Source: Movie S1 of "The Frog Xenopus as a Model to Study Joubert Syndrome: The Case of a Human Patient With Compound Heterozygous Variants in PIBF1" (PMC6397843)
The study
The authors use the larval skin of Xenopus laevis, which carries multiciliated cells with motile cilia, to test the function of the gene pibf1 and of PIBF1 variants found in a patient. Pibf1 is knocked down with a translation-blocking morpholino injected at the 4-cell stage into the lineage that forms the epidermis.

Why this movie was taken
To compare the cilia of skin multiciliated cells in control and knockdown larvae at about stage 30. Two panels side by side: left, labelled "control", an unmanipulated (wild-type) larva; right, labelled "LOF" (loss of function), a pibf1 morpholino-injected larva. Greyscale differential interference contrast high-speed video, with no fluorescent marker; larvae were flat-mounted under a cover slip and the most ventral skin cells were filmed. Recorded at 600 frames per second and played at 30 (0.05 × real time); the printed clock runs from 0 to 500 ms. No scale bar is given.

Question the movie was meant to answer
Does pibf1 knockdown affect the cilia of skin multiciliated cells, in their number or their movement?

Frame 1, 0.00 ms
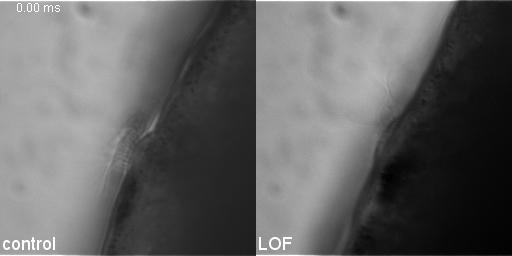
The skin of a Xenopus larva at this stage is dotted with multiciliated cells. In normal embryos each carries a hundred or more motile cilia, every one built on a basal body docked at the apical membrane, and dynein arms slide the axoneme's doublet microtubules to bend it. Because the basal bodies share an orientation, the cilia beat along the same axis, with an extended power stroke and a compact recovery stroke close to the surface, and drive fluid along the skin. They need not be in step: in other side views of Xenopus skin, one tuft shows cilia throughout the beat cycle at once [PMC7616087]. Pibf1 is a protein of the centrosome and centriolar satellites, needed to form primary cilia in cultured cells [PMC3480484]; the knockdown asks whether these motile cilia also depend on it, in number or in beating.

Here the epidermis is seen edge-on against the surrounding water. The control cell bears a thick tuft whose outer cilia sweep the same way along the skin, over others that lie across them near the base. The morphant cell shows only a few thin, separate cilia, splayed into the water at different angles. It therefore probably has fewer cilia, although cilia out of the focal plane would be missed. Their different angles could mean poor alignment or simply different phases of the beat. One frame cannot show whether either set is beating.

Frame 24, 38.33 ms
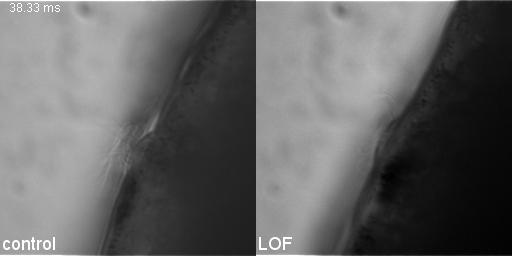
Both cells are beating, so knockdown has not abolished motility: dynein is still bending the axonemes of the few cilia left on the morphant cell. The control tuft changes shape every few milliseconds. Its cilia loosen and sharply bend, then gather again with their tips still trailing the same way along the skin. By about 32 ms it again shows a long sweep, but the finer pattern beneath it does not match the start, so other cilia have probably reached that phase and the tuft has not yet closed a cycle. Published rates of 20-30 Hz for Xenopus skin cilia [PMC7616087] correspond to cycles of roughly 33-50 ms, so a complete beat need not fit in this interval.

The morphant cilia move more separately. One straightens far into the water by about 7 ms, then curls down into a low hook near the skin by 38 ms. Another, first reaching outward, folds toward the surface within about 13-20 ms. Neither has regained its starting pose, so a full cycle probably takes longer than 38 ms, although tilting out of focus also changes how long they look. Having so few neighbours probably weakens the hydrodynamic coupling that helps nearby cilia stay in step.

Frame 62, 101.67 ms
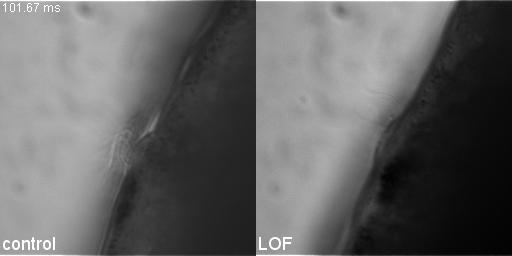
The control tuft closes its first full cycle, and the morphant cilia complete bends and reversals too, so their dynein motors and axonemes still work. The control returns close to its opening posture at about 67-70 ms, with the same long outer sweep and the same cilia crossing near the base; that is a beat near 15 Hz. This is slower than the 20-30 Hz reported for Xenopus skin [PMC7616087], perhaps because of temperature or mounting. By 102 ms its cilia are sharply curved to the same side.

On the morphant cell, two or more neighbouring cilia stand straight out by 47-50 ms, shorten toward the skin by 60 ms and at 70-80 ms are seen mainly as short hooks and end-on spots, before one stands far into the water again at about 90 ms. The cilium standing steeply near 3-7 ms reaches the same steep posture only at about 90 ms, whereas those extended near 48 ms lean further along the skin and are probably its neighbours. One cilium's cycle is therefore probably nearer 80 ms than the spacing of successive extensions suggests. By 102 ms two cilia point at different angles, one high and one reaching out lower on the cell, so they are out of step.

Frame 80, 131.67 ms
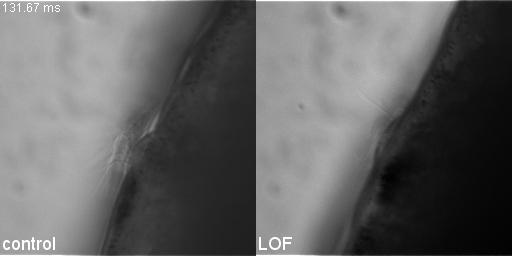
The few cilia left on the morphant cell run through another beat out of step, so knockdown still looks more damaging to cilium number and coordination than to the bending machinery itself. Around 112-117 ms one cilium is curled close to its base while a neighbour, still long, swings down toward the skin. By 122 ms a straight cilium reaches into the water, and at 127 ms two stand nearly parallel while another appears hooked low near the surface. Neighbours can therefore briefly share a posture, so their beat axes are probably not wholly random. This leaning extension repeats the one near 50 ms about 75-80 ms later, while the steep extension at 90 ms falls between them and probably belongs to another cilium. Each cilium would then take about 75-80 ms per beat, though I cannot be sure it is the same one.

The control tuft loosens and kinks by 112 ms, gathers into a long sweep at 117-122 ms, then arches again by 127-132 ms with cilia lying across its base, matching its posture at about 60-65 ms. A second return after about 67 ms supports a beat near 15 Hz, only slightly faster than the morphant's.

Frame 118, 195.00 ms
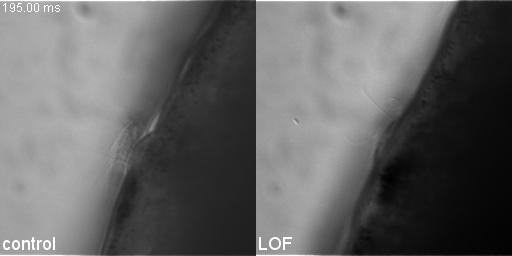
The sparse cilia of the morphant cell keep cycling at close to the control's pace. After the extension at 132 ms, a cilium curves low over the skin at 142 ms. One stands steeply at 153-158 ms, about 70 ms after its last steep posture, and a long, nearly straight one reaches into the water at 163 ms. The upper cilia then shorten and curl close to the surface by 185 ms, before one leans out again at 195 ms beside a short, hooked neighbour, about 70 ms after the previous leaning extension. Alternating neighbours make extensions appear every 30-40 ms, although each cilium probably beats only about every 70 ms.

The control tuft passes from one long common sweep at 142 ms to tight arches and kinks, then a looser, crossing array, still reshaping on its 67 ms cycle.

Water moves far more slowly past the morphant cell. A particle beyond its cilia drifts along the skin, slackening near 175-180 ms, and needs roughly 200 ms to travel one cilium length. A small particle crossing the control water until about 170 ms, at a broadly similar distance from the skin, moves about nine times faster in the direction the tuft's tips trail. Depth may differ, but so large a gap fits weak driving by few cilia.

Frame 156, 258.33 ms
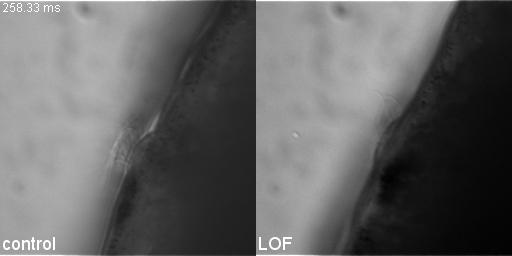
Flow past the morphant cell is unsteady, which is what a handful of cilia beating in bursts would probably produce. The particle beyond the cilia speeds up near 225-230 ms, then almost stalls at about 240-255 ms before creeping on by 258 ms. This stall comes about 70 ms after the slackening near 178 ms, close to one beat. It coincides with the cilia leaving their extended posture and curling for recovery, but one particle, which may also turn or move in depth, cannot establish cause.

The morphant cilia still complete their bends. The long cilium at 195 ms gives way by 205 ms to one leaning in the drift direction, probably part of a power stroke. At 217 ms one is raised while another lies low, out of phase; by 227-237 ms two extend almost together, and they curl low by 248-258 ms. The steep posture near 225 ms returns about 67 ms after the one at 158 ms, so the cycle remains near 70 ms.

The control tuft remains dense, gathering at 217 ms, flaring at 248 ms and arching tightly at 258 ms, when its posture resembles that of about 192 ms, one 67 ms cycle earlier. The clear differences so far are cilium number, coordination and flow, with little difference in beat rate.

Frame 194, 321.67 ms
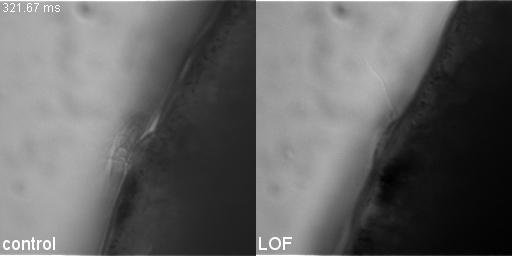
The morphant cilia finish another full bend, with their timing now less even. From the low curl at 258 ms, several reach into the water almost in parallel by 268 ms while another sweeps out lower on the cell. They bend down through 280-290 ms, with one lying low in the drift direction, and almost none are visible by 300 ms. One is raised close to the skin at 307-312 ms and stands fully out at 315-322 ms. The leaning extension at 268 ms comes about 73 ms after the one at 195 ms, but the steep one comes about 90 ms after 225 ms, against about 70 ms in the two cycles before. One cilium is therefore probably delayed while its neighbour keeps time, as weakly coupled oscillators would.

The particle resumes its drift from about 260 ms, moves fastest near 300 ms while the visible cilia are folded, and slackens again near 320 ms. Its slow phases are thus about 70 ms apart, matching the beat. Viscous flow at this scale has almost no inertia, so the push near 300 ms must come from cilia moving at that moment, probably including unseen ones on this or neighbouring cells.

The control cilia stay massed and arched the same way, opening into broad arches at 268 and 290 ms, and at 322 ms again resemble their posture of 67 ms before.

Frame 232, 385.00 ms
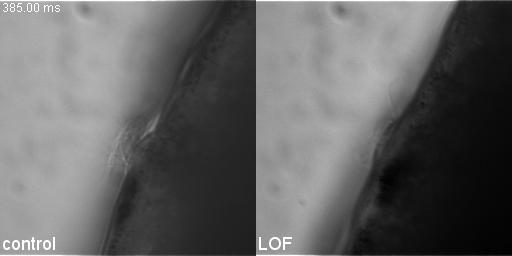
The morphant cell's few cilia pass through another staggered beat, as expected of cilia that are motile but too sparse to keep each other in phase. The cilium standing out at 322 ms is joined by others until several fan into the water at 338-343 ms. They are bent and shortened by 353 ms, low over the skin by 363 ms and nearly gone from view at 375 ms, before one begins to rise again at 383-385 ms. The leaning extension comes about 70 ms after the one at 268 ms, and the rising postures at 310 and 385 ms bracket about 75 ms, so both read most simply as one cycle each. The two extensions now fall closer together than in earlier beats, so the phase difference between these neighbours is changing.

The particles drift fastest at about 365-370 ms, as the cilia finish folding, then slow by 385 ms. Their pulses therefore keep a roughly beat-long spacing, though neighbouring cilia probably contribute too.

The control tuft keeps reshaping as a group, flaring at 343 ms and arching tightly at 375 ms, with its tips trailing the same way along the skin. A particle carried close past it between 340 and 390 ms roughly doubles its speed there, showing directly that water moves fastest beside the beating tuft.

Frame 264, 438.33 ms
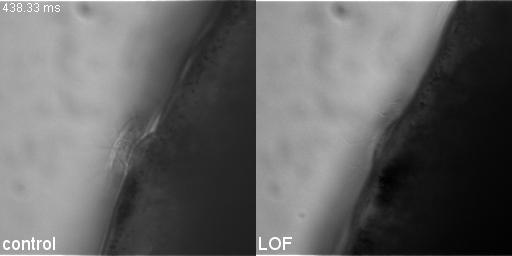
The morphant cell's remaining cilia complete another full bend, with the extended phase now more nearly shared among them. Two stand long and steep by 393 ms while a fainter one arches outward. Several fan at different angles and curvatures by 403 ms, and two lean out nearly parallel at 412 ms. They are curled low by 420-430 ms and almost flat at 438 ms. The leaning extension follows the last one by about 70 ms and the steep one by about 80 ms, so slightly different periods have brought these two neighbours closer to step. This probably reflects drift between weakly coupled cilia rather than restored coordination, as fainter cilia lower on the cell still differ in phase.

Water past the cell keeps moving the same way but in pulses. A second particle, further along the skin, is slowest near 395 ms as two cilia stand steep, and about twice as fast by 425 ms as they sweep over and curl low. That timing fits a push from the sweep along the skin, though neighbouring cells or bulk flow may share in it.

The control tuft stays massed and arched along the skin, loosening around 420 ms and curving tightly by 438 ms. Phase offsets among its many cilia probably keep the group from ever fully folding away.

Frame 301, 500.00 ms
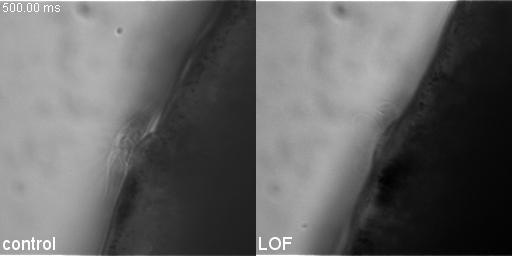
The control skin is driving fast flow, whereas water past the morphant cell creeps, the likely physiological cost of having few, poorly coordinated cilia. A sharp particle enters the control water at about 483 ms and within 10 ms travels farther, in the direction the tuft's tips trail, than the morphant particle does in 60 ms. Blurred particles ahead of it move as fast or faster, so this is not one odd tracer. The distances from the skin are broadly similar but depths may differ, so the size of the gap is approximate.

The morphant cilia are folded or only faintly lifting at 448 ms, stand steeply by 465-470 ms, lean out nearly parallel at 477-480 ms, then curl low by 490-500 ms. The same steep and leaning postures occurred about 65-70 ms earlier, so the beat continues at close to the control's 67 ms. The two neighbours now reach their extended postures within about 10 ms of each other. The particle further along the skin almost stalls until about 458 ms and moves on as they extend and sweep over, so these cilia probably contribute to the flow, weak as it is.

The control tuft stays dense and keeps its tips trailing along the skin. In these two cells, knockdown thus spares motility and nearly spares beat rate, but leaves fewer cilia, looser phase coordination and slower flow.

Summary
Larval skin multiciliated cells drive water when dynein bends many cilia in similar directions. The control cell keeps a dense tuft throughout. Its cilia loosen, gather and arch with their tips trailing along the skin (0, 102, 258, 500 ms), and the tuft repeats its pattern about every 67 ms all through the movie, a beat near 15 Hz. The morphant cell shows only a few thin cilia, about four or five in view at most, but these beat repeatedly. A steep extension recurs near 3, 90, 157, 225, 315, 393 and 467 ms and a leaning one, probably a neighbour's, near 50, 127, 195, 268, 340, 410 and 477 ms; they curl low or leave view between, as at 38, 185, 258, 300, 375, 438-448 and 500 ms. Each series has a cycle of about 70-75 ms (13-14 Hz), with the steep one less regular (about 67-90 ms). Interleaved, they look like extensions every 30-40 ms. Particles past the morphant cell creep along the skin in pulses, while several crossing the control water throughout the movie move roughly eight to ten times faster.

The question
The movie answers this largely for the two cells shown. For number, the difference is clear: a crowded control tuft against a few separate morphant cilia, at 0, 102 and 258 ms. Morphant cilia are most countable when extended, near 268, 343 and 403 ms. For movement, knockdown does not abolish beating (38-102 ms), and the beat rate is nearly the same, with at most a slight slowing that one cell cannot establish. Coordination among the few cilia is looser (112-117 and 205-217 ms), and flow is much weaker. Both rates are below the 20-30 Hz reported for Xenopus skin [PMC7616087] and the 22 Hz of another study at stage 32 [PMC8233316], so recording conditions probably slow both. One cell per condition, in one focal plane and without a control morpholino or rescue, cannot establish how general or specific the effect is, and some cilia may lie out of focus.

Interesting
First, the surviving morphant cilia reach far into the water (0, 163, 322 ms) and beat at nearly the control rate, so elongation and dynein function may be largely spared and the defect may lie earlier, in basal body production, docking or cilium initiation. Elsewhere CEP90, the PIBF1 protein, is needed for distal appendage assembly and basal body docking in Paramecium and mammalian cells [PMC9484695], which favours docking. I am moderately sure of their reach and rate, less of the cause. Counting centrin-labelled basal bodies, mapping their depth and measuring acetylated tubulin-labelled cilia would test it.

Second, two neighbouring morphant cilia seem to slide in phase: the leaning extension follows the steep one by about 35-45 ms early on, but by only 10-15 ms at 393-410 and 467-477 ms. Slightly different periods and weak hydrodynamic coupling would do this, and their near-parallel postures (127, 412, 480 ms) suggest basal body orientation is partly kept. Confidence is moderate for the drift, because cilium identity is inferred, and low for the cause. Longer films would show whether they slip apart again, basal body and rootlet co-labelling would measure orientation, and partial knockdown would relate cilium density to synchrony.

Third, flow past the morphant cell pulses at about the beat period: one particle slows near 178, 250 and 320 ms, and a second near 395 and 448 ms. In normal Xenopus skin, flow pulsation is low, under a tenth of the mean [PMC7616087], so losing cilia may remove the averaging that smooths it. The rhythm is moderately secure, but its link to these particular cilia is not, since one pulse peaked near 300 ms while they were folded. Many beads at known depths, filmed with the cilia in both conditions, would test this.

